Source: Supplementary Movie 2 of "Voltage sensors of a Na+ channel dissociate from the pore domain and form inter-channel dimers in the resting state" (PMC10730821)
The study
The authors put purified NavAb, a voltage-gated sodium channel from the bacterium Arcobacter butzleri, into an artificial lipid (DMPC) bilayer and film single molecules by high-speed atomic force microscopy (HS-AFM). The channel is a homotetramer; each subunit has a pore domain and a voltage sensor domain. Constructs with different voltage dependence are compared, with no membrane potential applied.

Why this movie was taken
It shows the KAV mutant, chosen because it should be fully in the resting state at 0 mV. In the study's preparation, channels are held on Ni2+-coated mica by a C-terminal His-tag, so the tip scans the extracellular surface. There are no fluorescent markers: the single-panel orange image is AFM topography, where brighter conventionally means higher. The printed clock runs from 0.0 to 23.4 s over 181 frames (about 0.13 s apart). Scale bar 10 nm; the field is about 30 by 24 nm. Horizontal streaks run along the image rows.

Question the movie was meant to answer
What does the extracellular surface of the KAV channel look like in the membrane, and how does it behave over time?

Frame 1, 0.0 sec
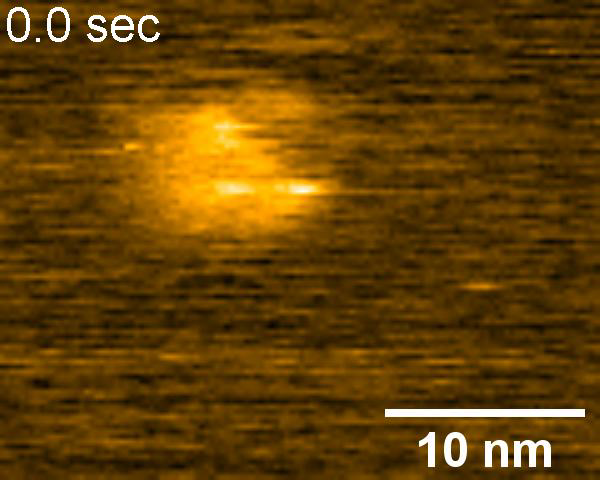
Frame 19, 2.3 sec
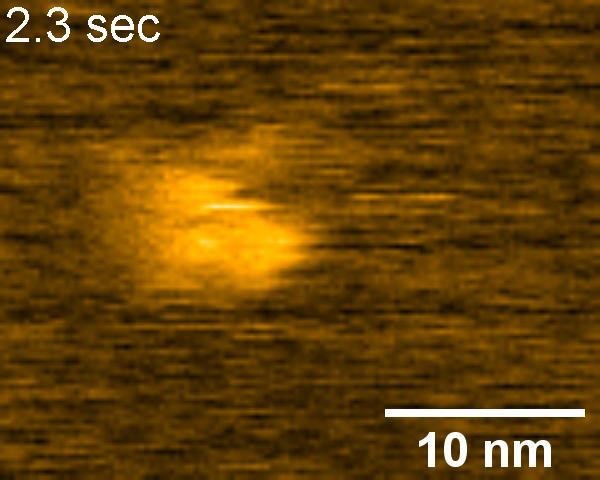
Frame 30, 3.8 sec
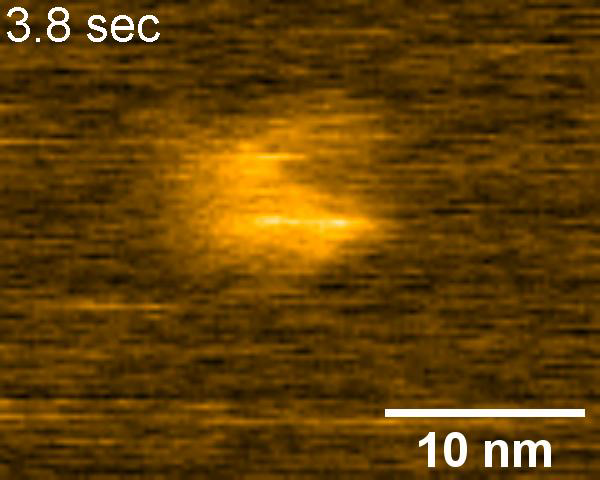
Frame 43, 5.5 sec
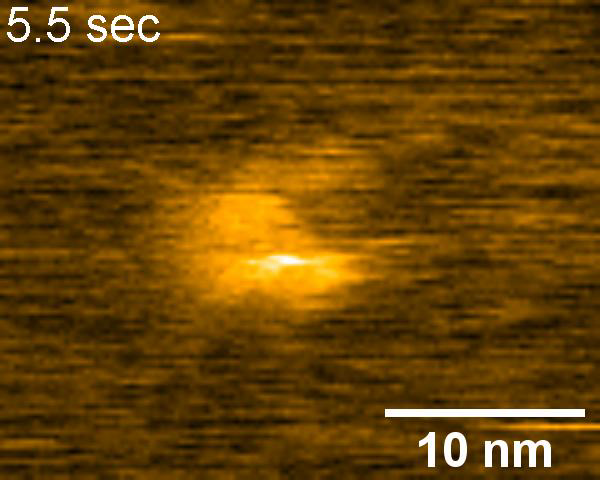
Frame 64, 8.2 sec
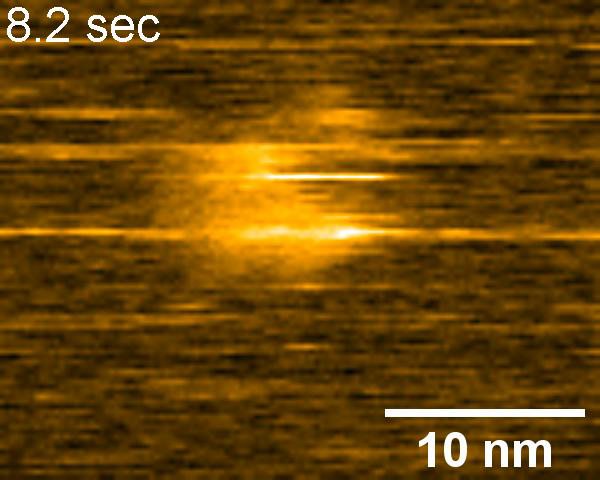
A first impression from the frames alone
No ring of four voltage sensors is resolved around the pore; the resting sensors may have left it. Seen: the highest features are three peaks about 3 nm apart, matching pore-domain neighbours in the study's wild-type movie; around them there is only diffuse, changing low material and never four outer domains. Known: in NavAb structures, each sensor packs against a neighbouring subunit's pore domain and connects through the S4-S5 linker. Inference: in the KAV resting state the sensors may detach from the pore and move in the lipid on this linker, too fast or too low to image. That would mean rest is a loose arrangement, not only S4 moved inward. Limited tip resolution and a low extracellular profile are serious alternatives.

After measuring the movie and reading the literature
Missing sensor ring in KAV movie proves nothing
No ring of four voltage sensors is seen around this one mutant sodium channel, but the same measurement also fails to pick out the attached sensors of a normal channel, so the movie cannot show whether the mutant's sensors left the pore.

NavAb is a tetramer whose four pore domains form a square, each flanked by a voltage sensor. The first reader saw no sensor ring around KAV, a mutant expected to rest at 0 mV, and suggested that its sensors had left the pore.

What is untested comes first. The deciding comparison, simulated images of docked and undocked KAV, could not be made. My positive control also failed: the peak finder picks out none of the four docked sensors as separate maxima in the wild-type mean, even almost unblurred. By eye, wild type does show outer lobes.

The observation itself holds, for one molecule. In 65 aligned frames three strong peaks about 3 nm apart recur in 3 of 3 time blocks and 2 of 2 half-sets; a weak, displaced fourth appears in 1 of 2 half-sets. No four-fold ring surrounds them, only a lopsided shoulder.

Its meaning cannot be read from this movie. KAV's pore depression is the shallowest of the four constructs. Wild type blurred to the same depression also shows no separate outer maxima. But it keeps four pore peaks, whereas KAV has three and a displaced one, so blur alone is not enough: the KAV molecule is probably deformed or badly inserted as well. The authors say as much: KAV was too unstable and difficult to reconstitute, and KAV clusters stood 3-4 nm above the bilayer instead of about 1 nm. The height of this particular molecule is uncalibrated. It later breaks into wandering blobs.

Detachment remains possible. In E32Q/N49K, distant particles survive blurring to KAV's level, yet KAV shows none in its mean and a peak at 5.2-10 nm in only 1 of 65 frames. This argues against detached sensors as visible as those of E32Q/N49K, but not against lower or faster ones. KAV's higher periphery could simply be blur, and single-frame peak counts do not separate wild type from E32Q/N49K, so neither is used.

The idea is the source paper's title claim, shown in E32Q/N49K with zero detection beside the pore and sensors at several nanometres, the distances coming from one channel. What is left as new is only whether KAV does the same, perhaps explaining its instability; that has no direct support. I put limited resolution on an unstable tetramer at about 70%, detached sensors at 15%, a broken or misoriented object alone at 10%, and docked but hidden sensors alone at 5%.

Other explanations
1) KAV sensors detached and mobile in lipid (about 15%). For: the paper shows this in E32Q/N49K, detection 0 for all plotted points from 5 channels, PD-VSD distances peaking near 5, 8 and 10 nm from 4 pairs of 1 channel; no ordered sensors in KAV. Against: distant particles remain in the E32Q/N49K mean when blurred to KAV's level (2 maxima at 5.7-6.5 nm, up to 0.66 of the peak), yet KAV shows 0 in the mean and 1 of 65 frames with any. This is conditional: if KAV stands taller, sensors would be relatively lower and could fall under the threshold, and fast ones could blur away. 2) Sensors docked but too low to see (about 5% alone). For: WT S3-S4 is unseen by the authors. Against: WT S1-S2 is seen by them, and a simulated activated-structure VSD stands about 1.2 nm high; a resting VSD was not simulated. 3) Not an intact, upright tetramer (about 10% as a sole cause; otherwise part of the best explanation). For: displaced fourth peak, later wandering blobs. Against: ~3 nm L stable in 3 of 3 blocks. Higher KAV periphery (0.55/0.45/0.34 at r 3/3.5/4 nm, WT 0.46/0.32/0.20) does not discriminate, because blur alone would raise it.

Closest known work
Nearest opened: PMC10730821 (source). Same: sensors leave the pore at rest in NavAb by HS-AFM, with a possibly unfolded S4-S5 linker. Differs: shown in E32Q/N49K, KAV excluded. Left as new: only whether KAV does the same, which is undecided here. PMC9986516 (opened, keyword passages): NavAb S4 smFRET shows three S4 states, resting-like distribution at 0 mV; does not test detachment in the passages read. PMC9674223 and PMC12107148 (abstract openings only): Eag and Kv2.1 under voltage show S4 displacement, in Kv2.1 with changed S4-pore contacts; an alternative picture. The disulfide-locked NavAb resting structure and the Kv simulation with detached sensors were read about only in the source Discussion.

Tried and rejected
Single-frame peak counts at r 3.2-5 nm: KAV 1.0, WT 0.8, N49K 0.8, E32Q/N49K 0.9; cannot tell WT from E32Q/N49K, so not used. My earlier reading that blur erases the WT outer maxima is withdrawn: a check shows there are none even at 0.1 nm blur once text is masked (those in a check were partly text). That mask also covers part of the WT lower right and of N49K, where the finder recovers only 2 of 4 inner peaks; the N49K blur series is discarded. Higher KAV periphery dropped as evidence against detachment. A check registration wrapped at the border; repeated with padding. A check radii off-centre for N49K and E32Q/N49K; discarded. Gaussian blur is only a proxy for tip broadening.

